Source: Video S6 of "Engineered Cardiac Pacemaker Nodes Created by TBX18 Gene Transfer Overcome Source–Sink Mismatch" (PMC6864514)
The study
The authors transduce neonatal rat ventricular myocytes with TBX18 (plus ZsGreen), or with GFP as control, form them into spheroids of about 1,000 cells, and pattern these as an electrical "source" touching a monolayer of untransduced myocytes, the "sink". They ask which part starts the beats.

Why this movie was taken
It is optical mapping of spontaneous activity in one coculture, most likely a GFP-spheroid control, though no label confirms this. The whole construct is loaded with Rhod-2 AM, a dye that brightens when intracellular calcium rises; the signal is shown in false colour on dark blue, with no colour bar. One panel: a narrow upright strip joined to a wider block. Source and sink are not labelled, and the design is not stated. Acquisition was at 500 frames per second, with a system built for areas of about 3 × 3 cm. The printed counter runs from 0 to 4887, unit not given; many frames repeat. No scale bar.

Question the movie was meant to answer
Where do calcium signals begin in the construct, and what path do they take?

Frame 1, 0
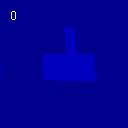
The coculture's state cannot be read with confidence yet: Rhod-2 appears low and almost perfectly even through both the narrow strip and the wider block, only slightly above the cell-free surroundings. Taken at face value this is diastole, when SERCA and the sodium-calcium exchanger keep cytosolic calcium low. But such a flat, soft-edged level may be an incompletely encoded opening frame, so a beat in progress is not excluded.

The cells are neonatal rat ventricular myocytes, coupled by gap junctions. In such cells, an action potential opens L-type calcium channels, and the entering calcium triggers ryanodine receptors to release more from the sarcoplasmic reticulum; Rhod-2 reports that rise, so it follows the electrical wave with a short delay. Inward-rectifier current normally holds ventricular myocytes near rest, though neonatal ones often keep some automaticity, at about 1 Hz in other cultures (PMC4452796). In other work, TBX18 shifts them toward a pacemaker phenotype; here the spheroids probably carry only GFP.

The strip is probably the spheroid source and the block the monolayer sink. That is a guess from shape, helped by two other recordings from this study in which a strip joins a block and calcium starts in the strip. A wave leaving the strip would have to charge many resting cells at the junction, whereas one starting in the block would meet a small load entering the strip. The first site to brighten should show which part leads.

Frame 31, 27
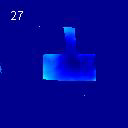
The myocytes are relaxing after a beat, and the order of recovery hints at where it began. At 18, Rhod-2 is high at one end of the block, along its far edge and at the strip's free tip, but low around the junction. By 27 all these areas have dimmed without any bright front moving inward. SERCA and the sodium-calcium exchanger are probably clearing calcium, with the junction region ahead. If decay time is similar everywhere, cells there fired first and the periphery last, so excitation probably started in the block near the strip's base, then spread outward and up the strip. No upstroke is visible, however, so separate end foci or regional differences in calcium handling or dye remain possible.

This pattern replaces the flat opening level everywhere at once by 18, with no travelling front, so recording most likely began during this decay and the opening frames understated the signal. The next upstroke should test the origin.

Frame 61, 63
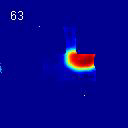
A new beat starts inside the block, not in the strip. Myocytes along the block's edge, just to one side of the strip's base, raise calcium first: Rhod-2 lifts faintly there at 36, clearly by 45, and is near its maximum by 54. By 63 a smooth, curved front has spread to the near end of the block, toward its far edge and across the junction into the base of the strip, whose upper part is still low. Gap-junction current is probably bringing each neighbour to threshold, and the front shows no obvious hold-up entering the strip, as expected for a small load.

The focus brightens with low-calcium tissue around it and no front leading in, so a spontaneous focus is likelier than re-entry. Edge cells have fewer neighbours draining current, which may let residual automaticity reach threshold. This supports the block origin inferred at 27, but places it beside the strip's base. If the block is the sink, the sink leads this beat.

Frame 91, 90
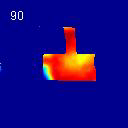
The beat that began beside the strip's base now captures nearly the whole coculture. Between 63 and 81, one continuous calcium front climbs the strip at a roughly steady pace while another crosses the block; by 90 the strip is high to its tip and only one far corner of the block is still rising. The strip therefore follows, and the smooth, unbroken fronts suggest good gap-junction coupling across the junction.

The block front seems to quicken as it nears the far end, where Rhod-2 rises faintly ahead of it at 81. Those cells may have been starting a small rise of their own, though residual calcium could look similar.

Near the origin, calcium is already falling by 90, probably through SERCA and sodium-calcium exchange. This supports using recovery order to locate the start, as at 27, but only roughly: cells near the junction recover before the early-activated near end. The wave has almost run out of resting tissue, and nothing re-enters.

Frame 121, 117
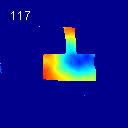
The last resting myocytes, at the block's far corner, fire by 99, so the beat captures the whole coculture and then relaxes in roughly the order it was activated. Rhod-2 falls first beside the strip's base, where this beat began, then outward through the block and from base to tip along the strip. By 117 calcium is near its low level around the origin but still high at the far end and strip tip. This ordered decline needs no travelling signal: each cell probably clears calcium through SERCA and sodium-calcium exchange on its own schedule, offset by when it fired.

The match is closer than I allowed at 90, since the near end also recovers well before the far end. The pattern resembles the decay at 18, suggesting the previous beat had a similar origin. Recovery was further advanced at 18 than at 117, so that beat came more than 99 counts earlier. No new upstroke appears in the recovered tissue, which argues against re-entry so far.

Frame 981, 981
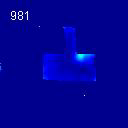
The same small group of myocytes beside the strip's base is still pacing the coculture. At 981 Rhod-2 again rises first there, with the rest of the tissue near its low level, and the beat just before, which began near 864, followed the route seen at 63–90: across the junction into the strip and outward through the block. The strip follows in every beat since 117, its tip firing about 36 counts after the focus.

The rhythm is steady: the intervals from 45 to 981 average about 117 counts and none differs from that by more than about two. A focus this regular is being reset once per cycle by one dominant driver, not competing with others.

Between beats no front travels while calcium clears, even at the origin, for some 50 counts. That silence argues against large-scale re-entry and favours an automatic focus, whose cells probably drift to threshold through residual pacemaker current or spontaneous calcium release. A re-entry circuit too small to resolve is less likely.

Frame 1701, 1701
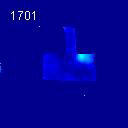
The myocytes beside the strip's base still pace the coculture, and the conduction route has not changed. In the beat beginning near 1584, calcium rises there first. One front has climbed over half the strip by 1611 while another crosses the block, and a sliver of the block's far edge fires last, near 1629. That late arrival weakens my suggestion at 90 that the far end starts a rise of its own.

The next beat begins at 1701, about 119 counts later. The six beats since 981 average 120 against 117 before, a small but consistent slowing. The leading patch is also broadening: cells further along the edge, away from the strip, trailed those beside it by about 3–5 counts in the first beats and now trail by 1–2.

If one count is one 2 ms frame, the rate is about four per second. In other neonatal rat monolayers spontaneous rates average near 1 Hz, rates above 3 Hz were attributed to re-entry, and one mapped re-entry turned every 255 ms (PMC4452796). The focal spread and quiet intervals here still suggest an automatic focus, but at that rate triggered firing or a tiny re-entry circuit is a serious alternative.

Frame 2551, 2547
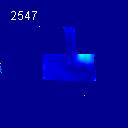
The edge of the block beside the strip's base still drives every beat, so the hierarchy has held: the block leads and the strip follows. In the beat beginning near 2430, calcium spreads from this group through the block and up most of the strip by 2457. The whole coculture is captured by 2475, then Rhod-2 falls in the usual order. No block or distant new focus appears. At 2547 the group is rising again; seven beats since 1701 average about 121 counts, so the cycle is now about 3% longer than the early 117.

The lead within the group has shifted. Cells further along the edge, which trailed by several counts in the first beats, now rise together with those next to the strip, and the centre of the earliest rise has moved away from the strip gradually over many beats. A coupled cluster probably shares pacing, with its leading cells changing as their rates drift, though a few counts are near the sampling limit.

At the focus, calcium lifts faintly at 2538 and is still well below peak at 2547, while the front downstream goes from low to high within about one nine-count step. Pacing cells probably depolarise slowly before firing, or the patch averages cells firing at slightly different moments.

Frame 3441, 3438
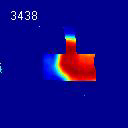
The block's edge beside the strip's base still paces the coculture, now slightly more slowly. Calcium rises there first again at 3411, and by 3438 one front is over halfway up the strip and another is well across the block, while the focus is already starting to recover. The preceding beat also recovered from the focus outward, so the strip still follows. The earliest rise is now centred further along the edge, about midway between the strip and the near end.

At 3438 both fronts are less advanced than they were 117 counts earlier, by roughly five counts of travel in the strip, giving a cycle near 122. Seven beats since 2547 average about 123, against 117 early on, a gradual slowing of about 5%.

Conduction has not slowed with it: the front climbs the strip about 12% faster than in the first beats. Longer rest between beats probably lets more sodium channels recover. The pacing cells, then, take longer to reach threshold; cooling alone would normally slow conduction too, so it fits poorly, while light or dye stress remains possible. A fixed re-entry circuit should shorten its cycle if its conduction sped up, which weakens but does not exclude that alternative.

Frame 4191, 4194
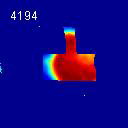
The block's edge beside the strip's base still paces the coculture, but it has slowed a little further. The fronts at 4194 nearly match those at 4068, giving a cycle near 126 counts; six beats since 3438 average about 125, against 117 early on. The delay arises at the focus: once a beat starts, calcium climbs the strip slightly faster than it did in the first beats, the block activates in the usual order, and the strip follows.

Despite the longer pause, the block's far part no longer clears fully. Just before the front arrives its calcium sits near a tenth of its signal range, against about 4% in the first beats, while the strip tip still clears fully. Transients in the block have also lengthened by roughly a tenth. Removal by SERCA and sodium-calcium exchange may be weakening there, through calcium loading or light or dye stress, though dye changes could mimic this.

At 4158 a patch spanning most of that edge rises fairly evenly, with no resolved front crossing it, although a wave at the speed seen elsewhere should take roughly ten counts or more. A coupled group probably drifts to threshold nearly together, which supports automaticity and a broad origin; spatial smoothing or a tiny circuit cannot be excluded.

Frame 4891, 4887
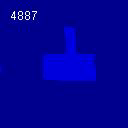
The block's edge beside the strip's base paces the last complete beat too, so in every beat the block leads and the strip follows. A patch there lifts fairly evenly at 4788, with calcium low in the strip and slightly raised in the far part of the block. By 4797 Rhod-2 peaks in its middle, midway along the edge between the strip and the near end, and falls off on all sides, suggesting a coupled group with a central leader, which favours a focus. By 4815 calcium has crossed the junction into the strip; the strip is captured by 4833 and the block's far edge fires last. Recovery again starts at the focus.

The rise at 4788 resembles that at 4158, giving five beats of about 126 counts. The slowing may be easing, but the final intervals show no clear plateau. Conduction up the strip remains faster, by nearly a fifth, than at the start.

The even, low level at 4887 is probably an encoding effect: the far end was well above rest at 4878, and cells do not clear calcium that abruptly here. If the strip holds GFP spheroids, they show no pacing dominance over the monolayer.

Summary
The coculture behaves as one coupled sheet of neonatal rat ventricular myocytes driven by a group at the block's edge, beside the strip's base. Rhod-2 reports the same sequence in every beat. In the first, calcium rises there (36–54), crosses into the strip and through the block (63–81), reaches the strip tip by 90 and the far corner by 99. It then falls from the focus outward, probably through SERCA and sodium-calcium exchange, and no front travels for some 50 counts until the next beat. Gap-junction current probably carries the wave.

All 40 beats follow this order, with none missed or reversed. The cycle lengthens from about 117 counts early to 123 by 3438 and 126 by the end, without a clear plateau. Meanwhile the leading site drifts along the edge, away from the strip, by roughly 0.4 strip widths, and conduction up the strip becomes nearly a fifth faster. The focal pattern favours a focus, but the rapid rate, if one count is 2 ms, keeps triggered firing or a tiny re-entry circuit open. The even, low levels at 0 and 4887 are probably encoding effects, not true rest.

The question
Calcium signals begin in the block, at the edge beside the strip's base. They spread across the block and, through the junction, up the strip to its tip, which fires about 34–36 counts after the focus. The movie answers this clearly for the construct's geometry: frames 36–63, 981 and 4788–4797 show the origin, and 63–99, 3438 and 4815–4833 show the path.

Whether source or sink leads is answered only partly, because neither is labelled. In two other recordings from this study with a strip joined to a block, calcium starts in the strip and enters the block, the reverse of this one. That fits the strip being the source and this construct being a control in which the monolayer drives it. One construct, with its identity unconfirmed, cannot show how controls generally behave.

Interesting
1. *The focus sits at a free edge and drifts along it.* Cells beside the strip lead by a few counts at first; by about 2547 the edge patch rises together, and later its middle leads. Edge cells have fewer neighbours draining current, so residual automaticity may reach threshold there. The location and drift are measured, the cause a guess. At about 4 Hz (if one count is 2 ms) the rate exceeds the 1 Hz typical of other cultures, where rates above 3 Hz were attributed to re-entry (PMC4452796). Voltage mapping at finer resolution, with HCN or ryanodine-receptor block, would separate these.

2. *The cycle lengthens by about 8% while conduction speeds up.* The pacing cells, not the coupling, probably change. Longer rest may let sodium channels recover more fully and so quicken the wave. Cooling alone should slow conduction, so it fits poorly; light or dye stress remains possible. I am confident of both trends, not of their cause. Controlled temperature and interrupted illumination would test it.

3. *Calcium recovery varies by region and worsens in the block.* At 90, junction cells recover before the earlier-activated near end. Late in the movie the far part of the block falls only to about a tenth of its range before each front, against about 4% early, although the cycle is longer; the strip tip still clears. Removal may be weakening locally, though dye changes could mimic this. Ratiometric calcium imaging during slower pacing would test it.

